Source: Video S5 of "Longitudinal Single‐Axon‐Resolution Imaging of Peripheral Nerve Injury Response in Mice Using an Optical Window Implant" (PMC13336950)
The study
The authors implant a soft, transparent PDMS window in the skin over the sciatic nerve of mice and use confocal, two-photon and second-harmonic microscopy to image the nerve in living, isoflurane-anaesthetised animals.

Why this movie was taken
It belongs to the part on imaging blood vessels and fast events through the window. DyLight 649-conjugated tomato lectin, injected into the tail vein, labels vascular endothelial cells and some blood cells. The colours are not explained for this movie. Probably red is lectin, green is S100-GFP (Schwann cells, but also fat cells and some perivascular cells) and orange is Nile Red (lipid, including myelin and fat); strain and dyes are inferred from the paper's other images. Single panel; the printed clock runs from 0.2 to 20.0 s over 56 frames, about 0.36 s apart if evenly spaced. No scale bar. No injury is mentioned for this movie.

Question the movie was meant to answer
What, if anything, changes or moves in and around the labelled vessels over seconds, and how steady is the view?

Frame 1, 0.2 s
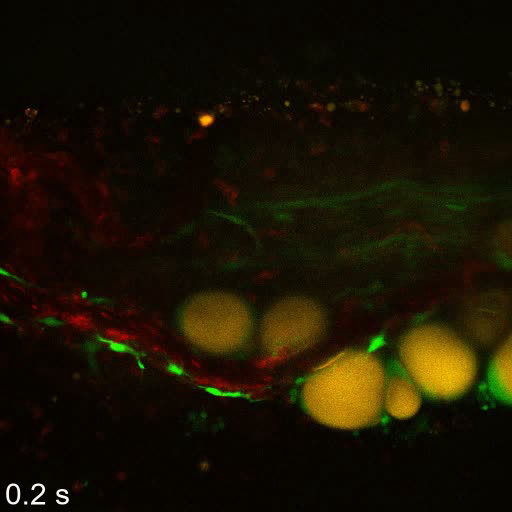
This is living tissue around a mouse sciatic nerve, where fat, blood vessels and Schwann cells lie side by side. Blood vessels in the nerve's outer sheath normally feed both nerve and fat, and endothelium carries a sugar coat that the injected lectin binds. Here lectin probably marks the patchy band curving beneath the nerve region and skirting the fat cells, most likely a vessel wall cut obliquely, with some blood cells perhaps labelled too. Bright, slender S100-GFP cells lie lengthwise along its outer edge; their position suggests perivascular cells or Schwann cells of small nerve branches, which GFP alone cannot separate. The large, smooth spheres are adipocytes, each filled by one Nile Red-stained lipid store, with GFP in the thin cytoplasm pushed to the rim. Fainter GFP strands above run roughly parallel, as Schwann cells along axons would, but no myelin outlines are resolved.

The recording asks whether blood cells pass, vessels change calibre, or heartbeat and breathing shift the tissue. At about 0.36 s per frame, fast blood cells could cross unseen and heartbeats would be undersampled. The tissue looks intact, with rounded fat cells and a continuous vessel band, but one frame cannot show whether blood is flowing.

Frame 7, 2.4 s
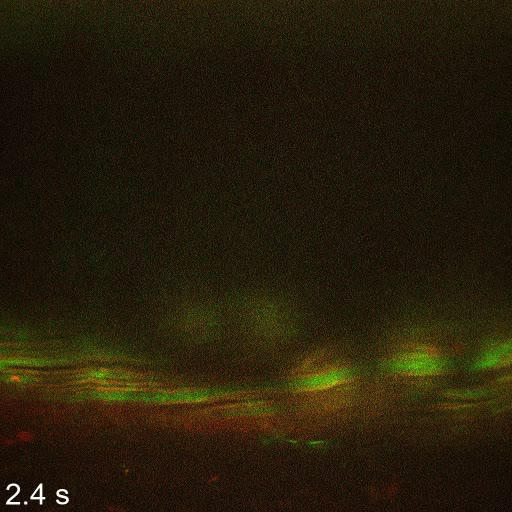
For about two seconds the tissue is mechanically quiet. Adipocytes, perivascular S100-GFP cells and the lectin-lined band hold their places, with no visible change in vessel calibre and no blood cell that can be followed. The parallel GFP strands sharpen slightly and fade again, which fits a tiny shift in depth and modestly supports Schwann cells lying along axons.

Then, within one frame interval, the whole tissue is displaced and a different layer is imaged. The strands across the nerve vanish, and along the side where the fat and vessel band lay, fine lengthwise lines carrying S100-GFP and Nile Red appear, as nerve fibres would. Brighter, blurred patches spaced like the fat cells interrupt them, probably where fibres are seen through overlying lipid. The signal is weak and grainy. Because fat, vessel and nerve change together, this is bulk movement in depth, not cells deforming or losing lipid. A breath is the likeliest cause, since isoflurane-anaesthetised mice can breathe slowly with abrupt efforts, but a leg-muscle twitch or a shift of stage or focus is possible. Recovery of the same view, and repetition, would favour breathing.

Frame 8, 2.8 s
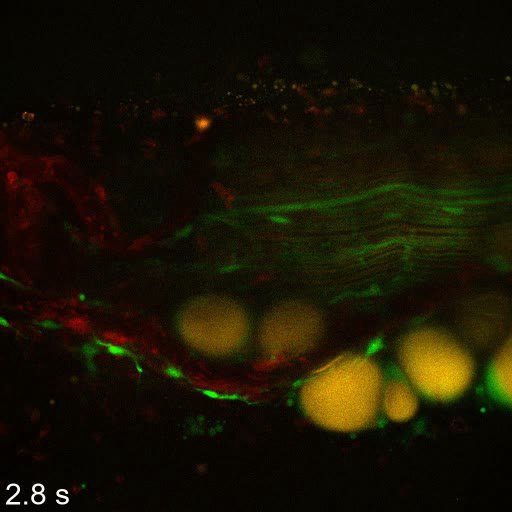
The tissue has returned from its excursion within one frame interval, about 0.4 s. The adipocytes are round and full again, the lectin-lined band skirts them as before, and the slender S100-GFP cells lie along its outer edge. Intact cells in the same arrangement confirm that the whole tissue was displaced and came back, probably pulled by its elastic connective-tissue attachments. A brief, reversible excursion fits a breath or muscle twitch better than a lasting stage or focus shift; only repetition at a regular interval would single out breathing.

The nerve now shows many fine, parallel GFP strands with darker gaps, strengthening the case for Schwann cells along bundled axons, though myelin is still not clearly outlined. Neighbouring strands bend together. Peripheral axons normally undulate, with slack that protects them during stretch, but incomplete settling could also contribute. The vessel band shows no obvious narrowing or widening, and blood flow remains untested.

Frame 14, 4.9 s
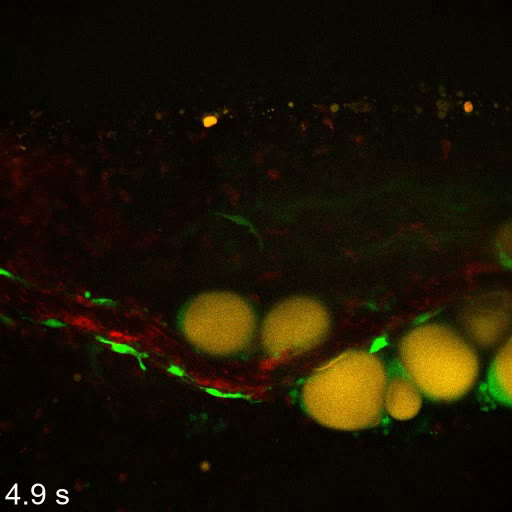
The tissue is settling after its excursion and shifting gently in depth, so the movie samples slightly different layers of the same nerve. The parallel S100-GFP strands fade soon after 2.8 s, partly return by 4.2 s, and are almost gone at 4.9 s. As they fade, the two adipocytes beside the nerve fill out and a slender, curved GFP cell sharpens. These paired, reversible changes mean different cells enter focus; Schwann cells are not losing GFP, nor fat cells gaining lipid. The return at 2.8 s was therefore to the same area but not quite the same depth.

The curved cell crosses the strand direction, so it probably lies in a neighbouring layer, perhaps the nerve sheath; its identity is uncertain. Slow relaxation, shallow breathing or an undersampled pulse could drive the shift.

The lectin-lined band becomes traceable farther over the fat without clear widening, and no blood cell can be followed. No second abrupt jerk has occurred, so breathing remains unproven.

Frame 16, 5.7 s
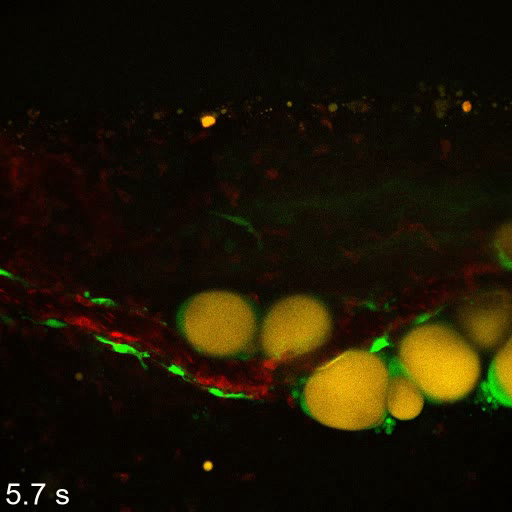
The tissue is still drifting slowly rather than jerking, and the drift now seems slightly uneven. The adipocytes along the vessel and the small lipid body beyond it edge one way along the nerve, while particles at the far edge of the nerve region edge the other way. This could be mild shear between loosely attached layers: in other work, the connective tissue around nerves lets them glide past their surroundings. Movement during a single scan could give the same small offset.

Depth is also still changing a little. The small lipid body and the beaded S100-GFP clusters under the fat cells sharpen, while a faint GFP patch beneath the vessel band fades. The beads may be adipocyte cytoplasm or neighbouring stromal cells. Nerve strands stay faint, so the earlier layer has not returned.

The lectin-lined band keeps its calibre, and its patches mostly hold position, as wall-bound label would; no passing blood cell can be followed. About three seconds have passed without a second jerk.

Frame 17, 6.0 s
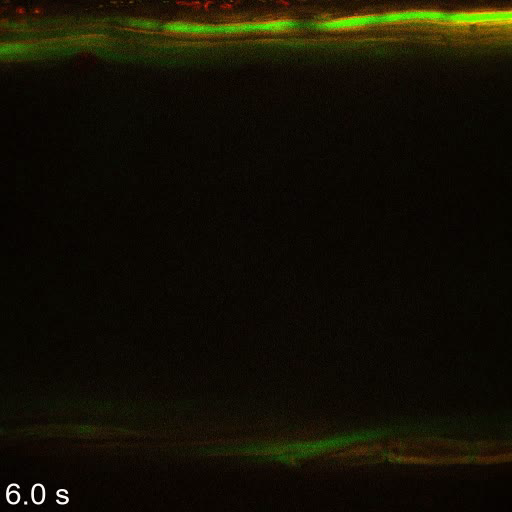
The nerve itself, with myelinated fibres, has abruptly replaced the fat and vessel band within one frame interval. Nile Red-stained lines run lengthwise beside S100-GFP strands, and some pair around a darker core, as a myelin sheath around its axon would. This is the movie's clearest evidence so far for myelinated axons with Schwann cells. GFP-marked breaks on one fibre could be a node of Ranvier or myelin clefts, but the detail cannot decide.

Fibres show only along the two flanks, fading into a dark interior. That most likely means a deeper cut through a rounded nerve, where overlying myelin scatters the light: in another depth series from this study, shallow planes show fibres across the nerve, and planes some 50 µm deeper keep only lit flanks. The interior need not lack axons.

Cells cannot remodel this fast, so the tissue or focus moved, or the recording jumped to another view. A second jerk, about 3.6 s after the first, would suit slow anaesthetised breathing. These fibres are sharper than those at 2.4 s and line both flanks rather than mainly one, so the movement probably went deeper or was caught at another phase. Return of the fat cells would favour a jerk. Lectin spots lie outside one flank, and flow cannot be judged.

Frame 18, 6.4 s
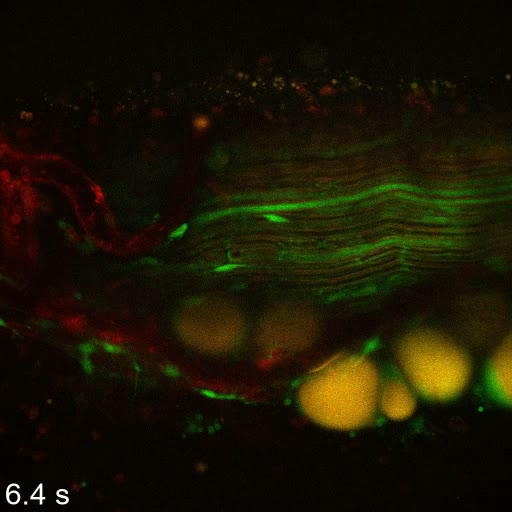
The tissue has sprung back within one frame interval. Adipocytes, the lectin-lined band and its bordering S100-GFP cells regain their earlier arrangement, so the fibres at 6.0 s most likely belonged to a brief excursion rather than a lasting jump to another view. That frame probably caught a deeper part of the movement than the one at 2.4 s.

The nerve also repeats its earlier behaviour: parallel GFP strands are sharp again, as at 2.8 s, while the two adipocytes beside it dim. Each recoil thus seems to bring back a similar layer before slow settling. Two jerks about 3.6 s apart, roughly 17 per minute, suit slow breathing under deep isoflurane; a third near 9.6 s would strengthen this. Fine Nile Red lines between the strands probably come from myelin.

Away from the fat, lectin outlines both walls of a curving vessel around a darker lumen. No blood cell can be followed inside.

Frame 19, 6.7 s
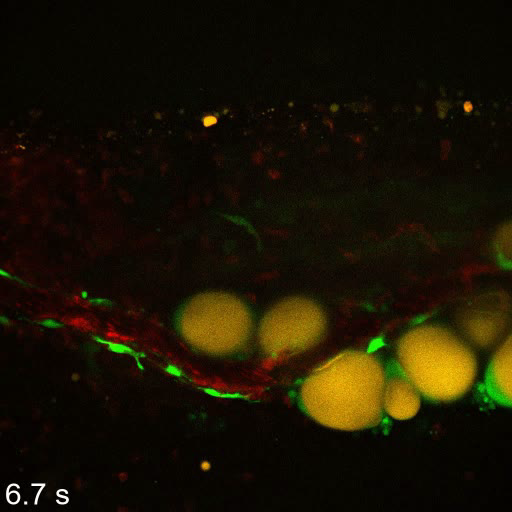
The tissue completes its recoil within another 0.4 s, carrying the nerve fibres out of focus and bringing back the layer seen before the jerk. The parallel S100-GFP strands and fine Nile Red lines are gone, the two adipocytes beside the nerve are full again, and the curved GFP cell reappears where it lay at 4.9 s. Its repeated appearance without fibres strengthens the idea that it belongs to the nerve sheath. The order since 6.0 s, flank fibres around a dark interior, then fibres across the nerve, then sheath, suggests the imaged layer moving from deep to superficial as the tissue relaxes.

At this stage the fibre layer has gone farther out of focus than after the first jerk, when faint strands were still visible one frame on, so the recoil does not stop at quite the same depth each time.

The curving vessel with an open lumen has left the focal plane; nothing shows that it closed. Along the fat, the lectin-lined band and its perivascular GFP cells sharpen without clear calibre change, and flow remains unproven.

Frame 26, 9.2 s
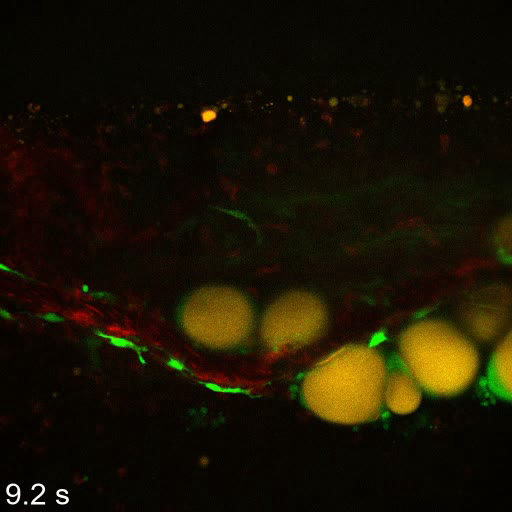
The tissue has not finished settling: it passes the layer seen at 6.7 s, then drifts back. At 7.1–7.4 s the curved GFP cell nearly fades, the two adipocytes beside the nerve are fullest, and the lectin-lined band is clearer along the fat. By 8.2–8.5 s those adipocytes dim, the curved cell sharpens and faint Schwann-cell strands return, only to weaken again by 9.2 s. This reversible order places the curved cell next to the fibres, as a nerve-sheath cell would be.

Strands thus partly return after both jerks, somewhat later this time. Damped rebound or shallow breathing could drive this, as could a heartbeat sampled too slowly.

Diffuse lectin also reappears beside the nerve, probably part of the curving vessel seen at 6.4 s. No jerk or trackable blood cell appears here, and the predicted third jerk is not yet due.

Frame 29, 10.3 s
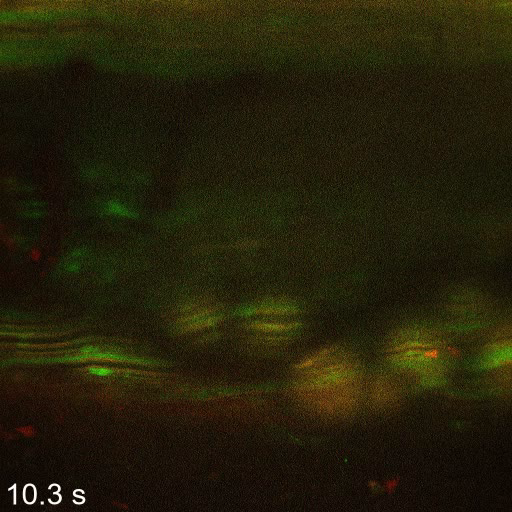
The tissue makes a third abrupt excursion at 10.3 s, about 4.3 s after the second and later than the predicted 9.6 s. Intervals of about 3.6 and 4.3 s fit slow, slightly irregular breathing of roughly 14–17 per minute, but without a breathing trace, recurrent twitches remain possible.

This time a gradual shift precedes the jerk: from 9.6 to 10.0 s Schwann-cell strands sharpen, the two adipocytes beside the nerve dim, and lectin in the curving vessel becomes clearer. So the slow movement is not only settling after a jerk.

At the peak, fat and vessel give way to fibres along both flanks of a dark interior, resembling 6.0 s. Fine Nile Red and S100-GFP lines also cross rounded patches spaced like the adipocytes but shifted along the nerve, more clearly than at 2.4 s. These are probably deeper fibres seen through the overlying fat, which supports that reading of the first excursion. No blood cell can be followed.

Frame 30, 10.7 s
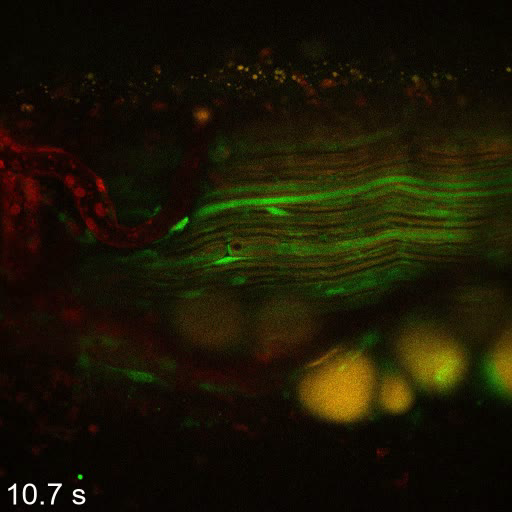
The tissue has recoiled for the third time within one frame interval, bringing back the fat cells and lectin-lined band in nearly their earlier places. As after the previous jerks, the layer of parallel fibres returns while the two adipocytes beside the nerve dim, so the excursion remains reversible, as breathing would predict.

This is the clearest view of the nerve so far. Fine Nile Red lines, probably myelin, flank dark cores between S100-GFP strands, as expected of Schwann cells along myelinated axons. The broader, continuous GFP strand could be a bundle of unmyelinated axons with its Schwann cells. Neighbouring fibres bend together at one place, which suggests normal slack, though motion during the scan could exaggerate it.

Lectin now outlines a curving vessel holding several rounded, labelled bodies. They are probably blood cells, perhaps leukocytes, though bulges of the endothelial wall are possible. The vessel is open, but only displacement of these bodies along it would show flow.

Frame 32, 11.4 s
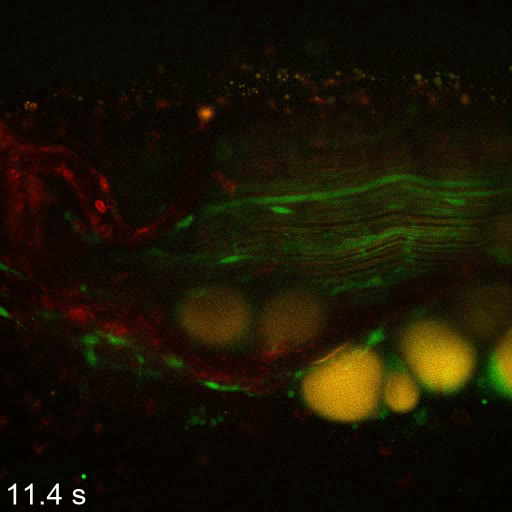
The tissue is settling after its third jerk, mostly by 11.0 s and only slightly since. Schwann-cell strands dim, the two adipocytes beside the nerve fill out, and the lectin-lined band and its bordering S100-GFP cells sharpen, so the imaged layer is again becoming shallower. Unlike after the second jerk, many fibres are still visible 0.7 s on, so the recoil does not end at the same depth each time. Their shared bend stays at the same place along the nerve in all three frames, favouring real slack over the scan distortion I raised earlier.

In the curving vessel, one rounded body moves less than half its own width from 10.7 to 11.4 s and now shows a bright lectin-bound rim around a darker centre, as a leukocyte held or slowed at the wall would. Freely flowing blood would have carried it away. A neighbour on the inner wall of the near limb shifts by about three-quarters of a cell width away from the bend, while an elongated spot on the outer wall stays put. This is a first hint of movement along the wall, though focus is still changing. The rest of the labelled bodies have dimmed.

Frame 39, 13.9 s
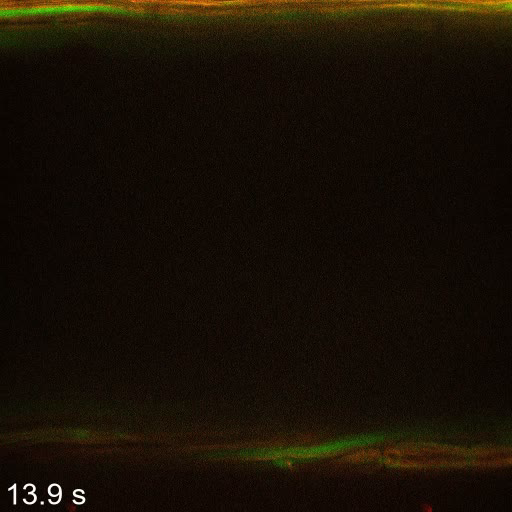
Labelled blood cells creep along the wall of the curving vessel, most likely as rolling leukocytes. Between 11.4 and 13.6 s, two rounded lectin-labelled bodies on the near limb's inner wall advance away from the bend: one by about two cell widths, the other by about two and a half by 12.8 s, in uneven steps. The ringed body creeps the same way by only half a width. An elongated spot on the outer wall stays put, so drift or focus cannot explain the advance. Elsewhere, rolling is brief, selectin-mediated tethering in venules and slows further on activated endothelium (61 µm/s in resting mesenteric veins, 7 µm/s after endotoxin, PMC3919751). Without a scale bar, roughly one cell width per second suggests the slow end. Rolling normally follows the blood, so flow probably runs from the bend outward along this limb.

The shallower trend seen at 11.4 s meanwhile reverses. Schwann-cell strands and myelin lines sharpen, adipocytes dim, and an S100-GFP patch emerges on one adipocyte, probably cytoplasm capping its deep side.

At 13.9 s the tissue makes its fourth excursion, 3.6 s after the third. Intervals of 3.6, 4.3 and 3.6 s strengthen the case for slow breathing. Fibres again line both flanks of a dark interior; one Nile Red outline pinches narrowly, possibly a node of Ranvier.

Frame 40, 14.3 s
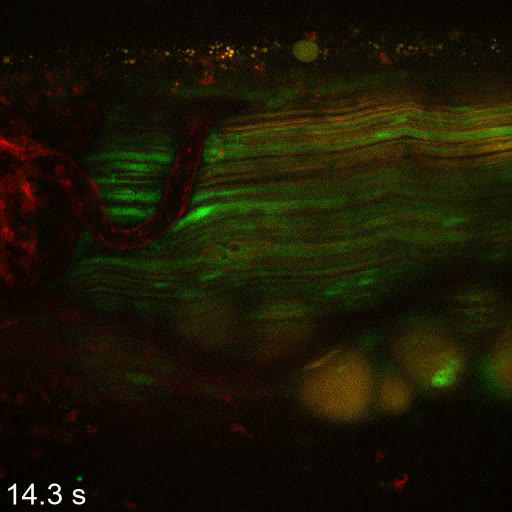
The tissue has recoiled for the fourth time within one frame interval, again stopping first at the fibre layer, apparently deeper than after earlier jerks. Myelin lines and Schwann-cell strands now span most of the nerve, while the adipocytes beside it and the lectin-lined band along the fat are dim. Faint fibres also appear just beyond the fat cells, supporting the idea that nerve continues beneath them. The S100-GFP patch on one adipocyte is compact and bright, as expected if it caps the cell's deep side, though a stromal cell pressed against it would look similar.

The curving vessel can now be followed as a continuous loop with lectin on both walls and a dark lumen. It interrupts fibres that reappear on its other side, so it probably crosses above them as a sheath vessel, with its blood absorbing light. A tapered GFP cell lies against its bend, either perivascular or a Schwann cell. Small lectin spots dot the vessel, but one frame cannot separate wall from blood cells or show flow.

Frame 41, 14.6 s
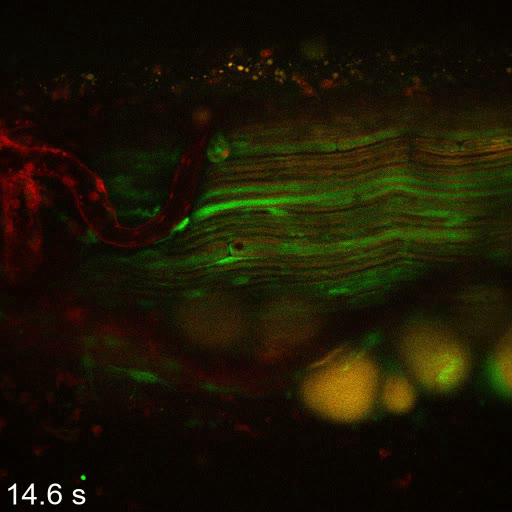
The tissue continues its recoil, more slowly now, and the imaged layer again becomes shallower. The adipocytes along the vessel brighten, while Nile Red-stained myelin lines around dark cores stay sharp across the nerve. On the capped adipocyte, lipid refills behind the S100-GFP patch, which becomes a streak, supporting deep-side cytoplasm or a cell pressed there.

The nerve's far flank and the particles beyond it now lie closer to the fat, while the vessel's bend and the adipocytes move only slightly along the nerve. A shallower cut through a rounded nerve would be narrower, so this probably shows the sloping flank rather than layers sliding. The fibres' shared bend persists.

One GFP strand now runs unbroken from the vessel along much of the nerve, so the tapered cell at its bend is more likely a Schwann cell. A forked GFP cell beside a small dark hole sharpens; its identity is unclear.

Rounded lectin-labelled bodies reappear in the vessel's near limb. The slow one lies about half a cell width farther from the bend than at 13.6 s, as expected if it kept rolling through the jerk, while the elongated outer-wall spot is where it was. The faster ones cannot be matched across the jerk.

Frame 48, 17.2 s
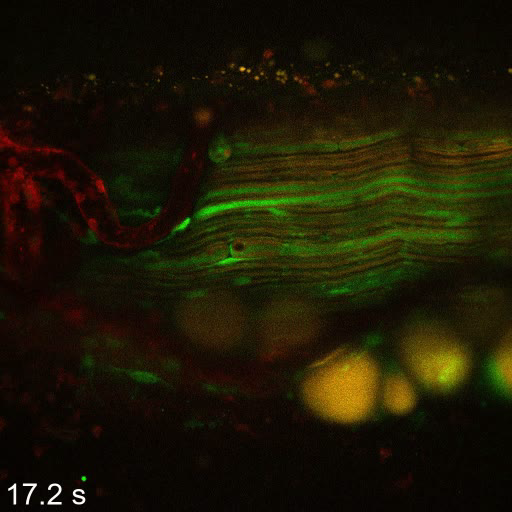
Labelled blood cells keep rolling along the curving vessel while the tissue rests. From 15.0 to 17.2 s one rounded lectin-labelled body on the near limb's inner wall moves about two and a half cell widths away from the bend. A second comes into view at the bend by 16.1 s and follows the same wall for about one and a half widths. Both go the way the earlier cells went, so they are most likely leukocytes rolling in a venule. The slow body hardly advances, and the elongated spot on the outer wall does not move at all, as a firmly attached cell or endothelial bulge would behave. Small spots in the far limb change between frames and cannot be followed, so the speed of free-flowing blood is unknown.

The tissue stays near the fibre layer instead of settling back to the sheath and fat, so its resting position has probably drifted relative to the focus. It makes one slow, reversible swing: around 15.4–16.1 s the far-flank fibres dim and a spindle-shaped S100-GFP cell brightens, and by 17.2 s the 14.6 s arrangement is almost restored. The rolling cells keep advancing through both directions of this swing, so depth does not explain them. Myelin lines and the fibres' shared bend persist, and no fifth jerk has occurred, though one is due soon.

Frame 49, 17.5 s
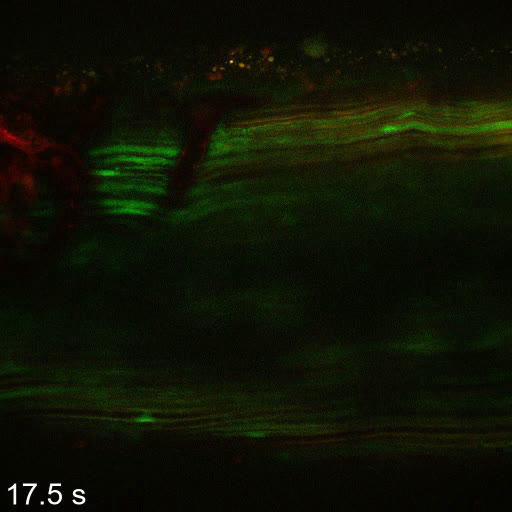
The tissue makes a fifth abrupt excursion, about 3.6 s after the fourth. Intervals of 3.6, 4.3, 3.6 and 3.6 s now make slow breathing, about 16 per minute, the best explanation, though regular twitches cannot be excluded without a breathing trace.

Within one frame the fat cells vanish and fibres line both flanks of a dark interior, one flank lying where the fat had been. The nerve therefore extends beneath the fat, and the focal plane now cuts deeper into it, probably because the breath lifts the nerve toward the objective. The fibres' shared bend stays at almost the same place along the nerve, so the movement is mainly in depth and the slack is real.

Sharp S100-GFP strands now show between the curving vessel's two limbs. The far limb is mostly a dark stripe interrupting them, as expected if blood overhead shadows deeper fibres. The rounded lectin-labelled bodies are no longer distinct, so flow cannot be judged.

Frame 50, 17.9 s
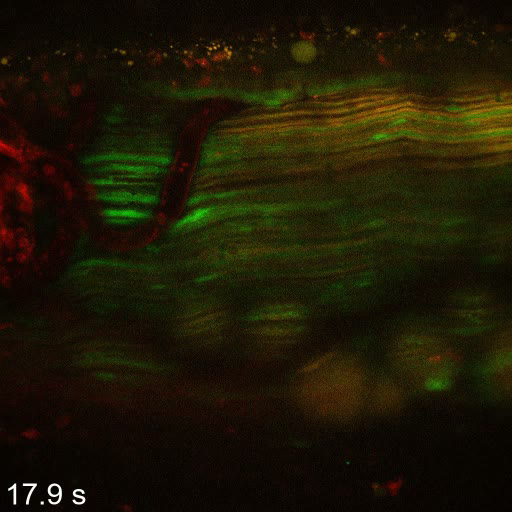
The tissue has recoiled from its fifth excursion within one frame interval, again stopping at the fibre layer, as after the fourth. Nile Red-stained myelin lines and S100-GFP strands span most of the nerve, while only a few adipocytes return, dim and blurred, with the S100-GFP patch compact again. Fine fibres show inside rounded patches spaced like fat cells, with darker gaps between. Nerve therefore lies beneath the fat; the lipid stores probably pass light better through their centres than at their refracting edges.

The dark stripe at 17.5 s is now a vessel limb with lectin on both walls and a dark lumen, in nearly the same place. This supports my reading of the stripe as a blood shadow over deeper fibres, and the limb shows no clear calibre change.

Two small lectin spots lie inside that limb, and a rounded body sits at its bend. The spots are probably blood cells or fragments, and the body, similar in size to the cells rolling earlier, is probably another leukocyte, though an endothelial bulge is possible. None was distinct at 17.5 s, and the near limb is too blurred here to follow the rolling cells.

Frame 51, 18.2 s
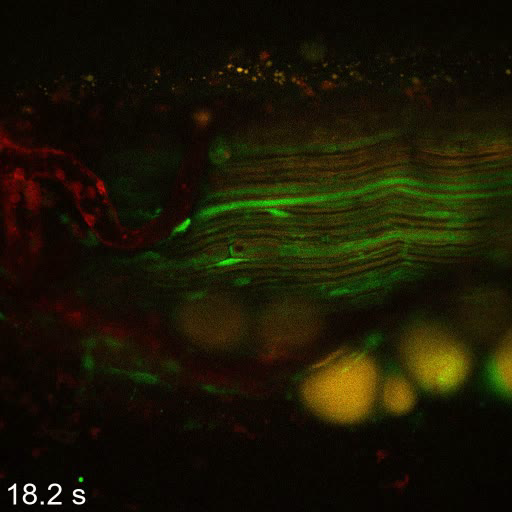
The tissue follows the same two-step recoil as after the fourth jerk: it stops first in deep fibres, then reaches a shallower layer one frame later. Adipocytes regain their bright lipid and the fibres seen through them vanish, while the forked S100-GFP cell beside its dark hole and the long, unbroken GFP strand return. On the capped adipocyte, the GFP patch weakens as lipid refills around it, again favouring a position on the cell's deep side.

A short pair of Nile Red lines with thin GFP strands lies obliquely along the largest adipocyte, dimly present at 17.9 s too. It is probably a small myelinated branch. At the fibres' shared bend, a faint GFP process crosses them, perhaps a stromal or Schwann-cell process, so local tethering might contribute to the bend alongside slack.

The vessel's far limb dims while its near limb again shows several rounded lectin-labelled bodies. The depth is close to that before the jerk, so they can be compared with 17.2 s: the cell that had come round the bend lies about two-thirds of a cell width farther along the inner wall, and the outer-wall spot has not moved. Slow rolling thus seems to continue through the jerk.

